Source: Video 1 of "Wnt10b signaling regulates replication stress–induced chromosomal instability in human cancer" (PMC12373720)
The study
The authors use human colorectal cancer cell lines to ask whether Wnt signalling and DNA replication stress affect microtubule growth, chromosome segregation and chromosome breakage. They change Wnt signalling with inhibitors, gene knockouts or added Wnt proteins, and follow microtubule ends in living cells.

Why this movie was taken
It is an example of the recordings used to measure microtubule plus-end growth rates. An HCT116 cell was transfected with a plasmid expressing GFP-EB3, a fluorescent end-binding protein that marks microtubule plus tips. The cell was treated with dimethylenastron (DME), an inhibitor of the kinesin Eg5/KSP, 1 h before imaging, to hold cells in prometaphase with monopolar spindles so that all are measured in the same mitotic phase. The caption names no Wnt or replication-stress treatment. Single panel, shown in grey with contrast apparently inverted (dark = more GFP-EB3 signal). Widefield live imaging with a 60x objective at 37 °C. Frame interval and total duration are not stated. Scale bar 10 µm.

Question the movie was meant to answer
How do the GFP-EB3-marked microtubule plus tips move in a mitotic cell, and how fast do they grow?

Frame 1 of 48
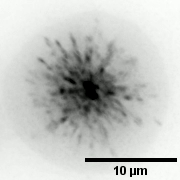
This HCT116 cell is held in prometaphase with its microtubules organised as a single aster, the state expected when DME blocks Eg5. Eg5 normally slides antiparallel microtubules apart, pushing the two centrosomes to opposite poles; without it they stay together, and in other monopolar cells the chromosomes gather in a rosette around them. Here the chromosomes are unlabelled.

GFP-EB3 binds the freshly added, GTP-like tubulin lattice at a growing end and is lost as that lattice matures, so each comet marks a microtubule that is polymerising; paused or shrinking ones largely lack it. Comets about 1–2 µm long, mostly aligned along radii, surround one intense, lobed focus roughly 2 µm across. That focus is probably the paired centrosomes, with EB3 on many newly nucleated ends and perhaps on the centrosomes themselves, but the signal is too dense to resolve two. Some tips have reached 7–8 µm from the focus, into the outer cytoplasm of a rounded cell about 18 µm wide, where diffuse signal probably reflects unbound GFP-EB3 and out-of-focus comets.

The radial order suggests plus ends pointing outward. Following comets over time will test this and give growth speed, provided the frame interval is known.

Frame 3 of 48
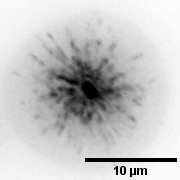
The aster's microtubules are growing outward by adding tubulin at plus ends that point away from the centre, which supports the polarity inferred earlier. Several comets can be followed along nearly straight radii through this interval, including two on one flank and one on the opposite flank. Each advances about 1.0–1.2 µm in two frame steps, or roughly 0.5–0.6 µm per step, and a fainter outer one moves somewhat more. Because opposite flanks move apart while the focus stays in place, this is not cell drift. EB3 itself need not travel; it keeps rebinding as the tip advances. The interval here is unstated, but the same assay in HCT116 cells has been recorded every 2 s [PMC7723298]; at that interval, growth would be about 15–18 µm/min.

One outermost tip comes within about 1 µm of the cell edge, while another fades near the periphery, having paused, started shrinking or left focus. A dense comet beside the focus lengthens into a streak about 2.4 µm long, probably several ends growing along a shared bundle. The focus changes outline but does not split, consistent with continued Eg5 inhibition.

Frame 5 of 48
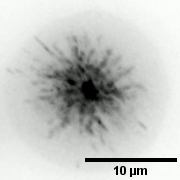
The aster keeps renewing itself: plus ends continue polymerising outward while others stop at the periphery, as expected of dynamic instability. One comet on the flank opposite the dense streak advances about 1.4 µm over the two steps, and a long radial comet across the aster covers about 0.6 µm per step, so these ends grow at 0.6–0.7 µm per step, similar to or slightly faster than the comets followed before.

Several outer tips behave differently. One gains ground in the first step, then barely moves beside the cell margin; another loses most of its GFP-EB3 near the edge, and others fade completely. Loss of the GTP-like cap at a pause or catastrophe, perhaps promoted by contact with the cortex, would explain this, but so would tips leaving focus.

The dense streak separates into an outward-moving comet and a compact spot about 2 µm from the focus, supporting several ends along one bundle. That spot hardly shifts in the last step; it could be a slowed end or new comets replacing departing ones. The single focus persists.

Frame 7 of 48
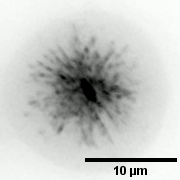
The aster is still polymerising outward, and it is also losing growing ends at its rim. The compact spot beside the focus now moves about 1 µm away from it over two steps, briefly stretching into a streak. It is therefore probably a growing end, or several in a bundle, rather than the stalled one considered earlier. It and a comet on an adjacent flank cover about 0.5 µm per step, at the low end of the range seen so far. Microtubules tilted out of the image plane would look slower, and real growth rates may also vary.

The long outer comet consists of two tips in file: the leader vanishes in the first step, while the follower gains about 0.5 µm and then disappears too. An isolated tip near the opposite margin also covers about 0.5 µm as its GFP-EB3 thins and dims, then vanishes in the second step. These ends were therefore growing until close to their loss, consistent with pause or catastrophe, although leaving the focal plane remains possible.

The focus narrows and lengthens to nearly 3 µm. Paired centrosomes may be turning into view or shifting slightly apart, or the ends around them may be rearranging. It remains one body with comets on all sides, so there is no sign of bipolar spindle assembly.

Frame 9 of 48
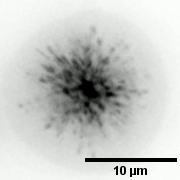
The aster is being resupplied at its centre while older plus ends keep growing into the outer cytoplasm. Beside the focus, a dense streak becomes a distinct comet about 0.7 µm farther out, and a lobe at one end of the focus resolves into a separate spot. Several microtubules have probably just started growing there, by centrosomal nucleation or by rescue of shrinking ones; these cannot be told apart, and in widefield some may have come into focus.

Farther out, two tips on flanks roughly at right angles advance about 1.2 and 1.4 µm over the two steps, keeping 0.6–0.7 µm per step even 6–8 µm from the focus, so reaching the outer cytoplasm does not by itself slow growth. A fainter third tip seems to cover nearer 0.9 µm per step. A bright peripheral comet instead advances briefly, then loses most of its GFP-EB3, consistent with pause or catastrophe.

The focus shortens and broadens again, so its earlier elongation was not progressive centrosome separation; the aster remains monopolar.

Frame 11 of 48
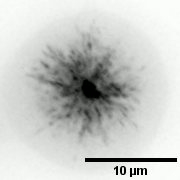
The aster is sending its recently started microtubules outward, so the crowded centre acts as a source of growing ends. A compact spot just off the focus in the previous note moves about 0.9 µm away over two steps and lengthens into a radial streak, as expected of a polymerising end rather than a stationary nucleation site. The dense comet on an adjacent flank first forms a curved cluster with its neighbours, then spreads into several weaker streaks about 0.9 µm farther out. Several microtubules therefore probably contribute to it, growing at slightly different angles.

Farther out, one tip about 7 µm from the focus covers roughly 1.1 µm over the same steps while its GFP-EB3 dims. An isolated spot near the cell margin barely moves, then vanishes, again consistent with pause or catastrophe. Comets across the aster are only slightly weaker and softer, so a general focus change explains little of this loss, although single tips may have left the focal plane.

The focus stays single and compact, with microtubules radiating all around it, so the monopolar state holds.

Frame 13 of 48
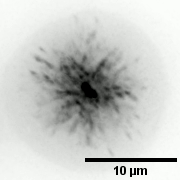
The focus now shows a waist and two lobes roughly 1 µm apart, the best hint so far that paired centrosomes lie inside it. Its length has not increased since the previous note, so they are probably more clearly outlined because fewer labelled ends crowd around them, or because focus improved, and not because they are separating. With Eg5 blocked, they remain in one aster.

Plus ends keep growing outward. On one flank, a comet advances about 1.1 µm over two steps while its inner neighbour covers about 1.0 µm along nearly the same radius, so these two microtubules lengthen at about the same rate although one tip is some 1.5 µm ahead. A tip on the far side moves a similar distance to within a micrometre or two of the cell margin. Another outer tip advances in the first step, then nearly disappears.

Nearer the centre, a dense cluster opens into several distinct comets, and fresh streaks and spots appear close to the focus, probably from new nucleation or rescue. One streak pulls clear of the focus, leaving a gap, as expected when a cohort of growing ends moves on.

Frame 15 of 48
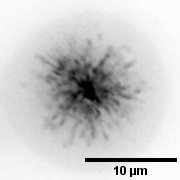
The aster is losing growing ends at its rim while a denser, less advanced cohort fills the zone behind them. On the flank that carried the three most distant comets, one tip slows to about 0.2 µm in the first step, having covered about 0.6 µm per step before, and draws out into a fainter streak; it then loses its GFP-EB3, and the other two fade. A tip on the opposite side covers about 0.7 µm before vanishing. Pause or catastrophe probably explains much of this turnover. Comets elsewhere stay as sharp as before, so a general focus change is unlikely, though single tips may have tilted out of the plane.

Microtubules at middle radii keep polymerising: a long streak extends about 1.4 µm over two steps and another comet about 1.3 µm, while a neighbour covers nearer 0.9 µm. On one flank, comets form a curved pattern about 5 µm from the focus, perhaps bent or overlapping microtubules, or growth around an unlabelled chromosome.

The focus loses its waist and becomes wedge-shaped, so the two-lobe outline was transient and only weak evidence for resolved centrosomes. A spot at its end hardly moves but stretches into a short spike, probably newly growing ends. The aster stays monopolar.

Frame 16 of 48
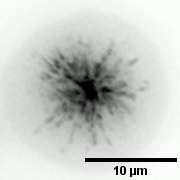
The aster keeps polymerising outward at a steady pace. Over this single step, peripheral tips on several flanks each advance about 0.6 µm along their radii, including two neighbours on one side and two on an adjacent flank, matching the rate seen earlier. Not every end persists: two faint tips on another flank dim or disappear, through pause, catastrophe or loss of focus. Few growing ends now lie more than 6 µm from the focus, while the inner zones remain well filled.

The curved pattern about 5 µm from the focus now resolves into separate, nearly straight radial comets, so overlapping ends explain it better than bent microtubules or growth around a chromosome.

Beside the centre, a dense comet strengthens on one side and a streak extends from the focus on another, probably microtubules starting or resuming growth. The short spike is lost, so those ends were short-lived, moved on or left focus. The focus regains a slight waist without lengthening, and the aster remains monopolar.

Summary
Eg5 normally pushes the two centrosomes apart. With DME blocking it, this prometaphase HCT116 cell keeps its microtubules in one aster. GFP-EB3 binds newly added tubulin at growing plus ends, so each comet marks a polymerising microtubule. Times are frame numbers because the interval is unstated. The 48 frames are one 16-frame recording played three times, so frames 1–16 are the whole observation, and the jumps at frames 17 and 33 are restarts and not biological events.

Plus ends grew outward on all sides throughout. By frame 3, opposite flanks were advancing away from a stationary focus, which rules out cell drift. Many comets faded near the cell margin (frames 5–7 and 13–15), through pause, catastrophe or leaving the focal plane. Detectable growing ends more than 6 µm out fell from about 8–12 in frames 1–5 to 3–5 in frames 15–16, while the inner zones stayed filled. New comets emerged beside the focus (frames 9–11 and 13), probably from centrosomal nucleation or rescue, so the aster persisted while its growing ends turned over. The focus, probably the paired centrosomes, showed two lobes about 1 µm apart in frame 13 but never separated progressively. No bipolar spindle assembled.

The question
Plus tips moved outward along nearly straight radii. Across 69 comets tracked for at least four frames, the median advance was 0.54 µm per frame step, with the middle half at 0.45–0.62 µm. Displacements between neighbouring frames, counted without assuming a direction, also peak at 0.4–0.8 µm outward. Some tips slowed or vanished near the margin.

The movie answers the question partly. Direction and displacement per step are clear, but speed needs the frame interval. An earlier study using this assay in HCT116 cells recorded every 2 s [PMC7723298]. If that holds here, the median is about 16 µm/min (middle half about 14–19) and the recording lasts about 30 s. Tilted microtubules look slower in projection, and crowding limits tracking near the focus. One cell cannot show any effect of Wnt signalling or replication stress.

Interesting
1. Tips kept about 0.6 µm per step 6–8 µm from the focus (frame 9), yet many dimmed near the margin. Contact with the cortex might trigger catastrophe. I am confident of the dimming but not of its cause: overall sharpness barely changed, but total signal fell by about 11% and single tips could leave the plane. Fast volumetric imaging of EB3 with labelled tubulin and membrane would separate pause, shrinkage and focal loss.

2. Comets within about 3 µm of the focus advanced only about 0.4 µm per step, against about 0.6 µm beyond 4.5 µm. Ends near the centre may be tilted out of the plane, blurred together, or really growing more slowly, perhaps along kinetochore fibres. Dense comets there also opened into several weaker ones (frames 5, 11 and 13), so several ends probably share a bundle. I trust the slower apparent advance, but its cause is a guess. Three-dimensional tracking with labelled kinetochores, and augmin depletion to test branching, would help.

3. The focus stayed near the middle of the cell while its outline changed. Radial microtubules might centre it by pushing on the cortex or being pulled by dynein. The position is clear in this plane, but active centring is speculative. Tracking labelled centrosomes in three dimensions after laser-cutting one side, or after dynein inhibition, would test this.

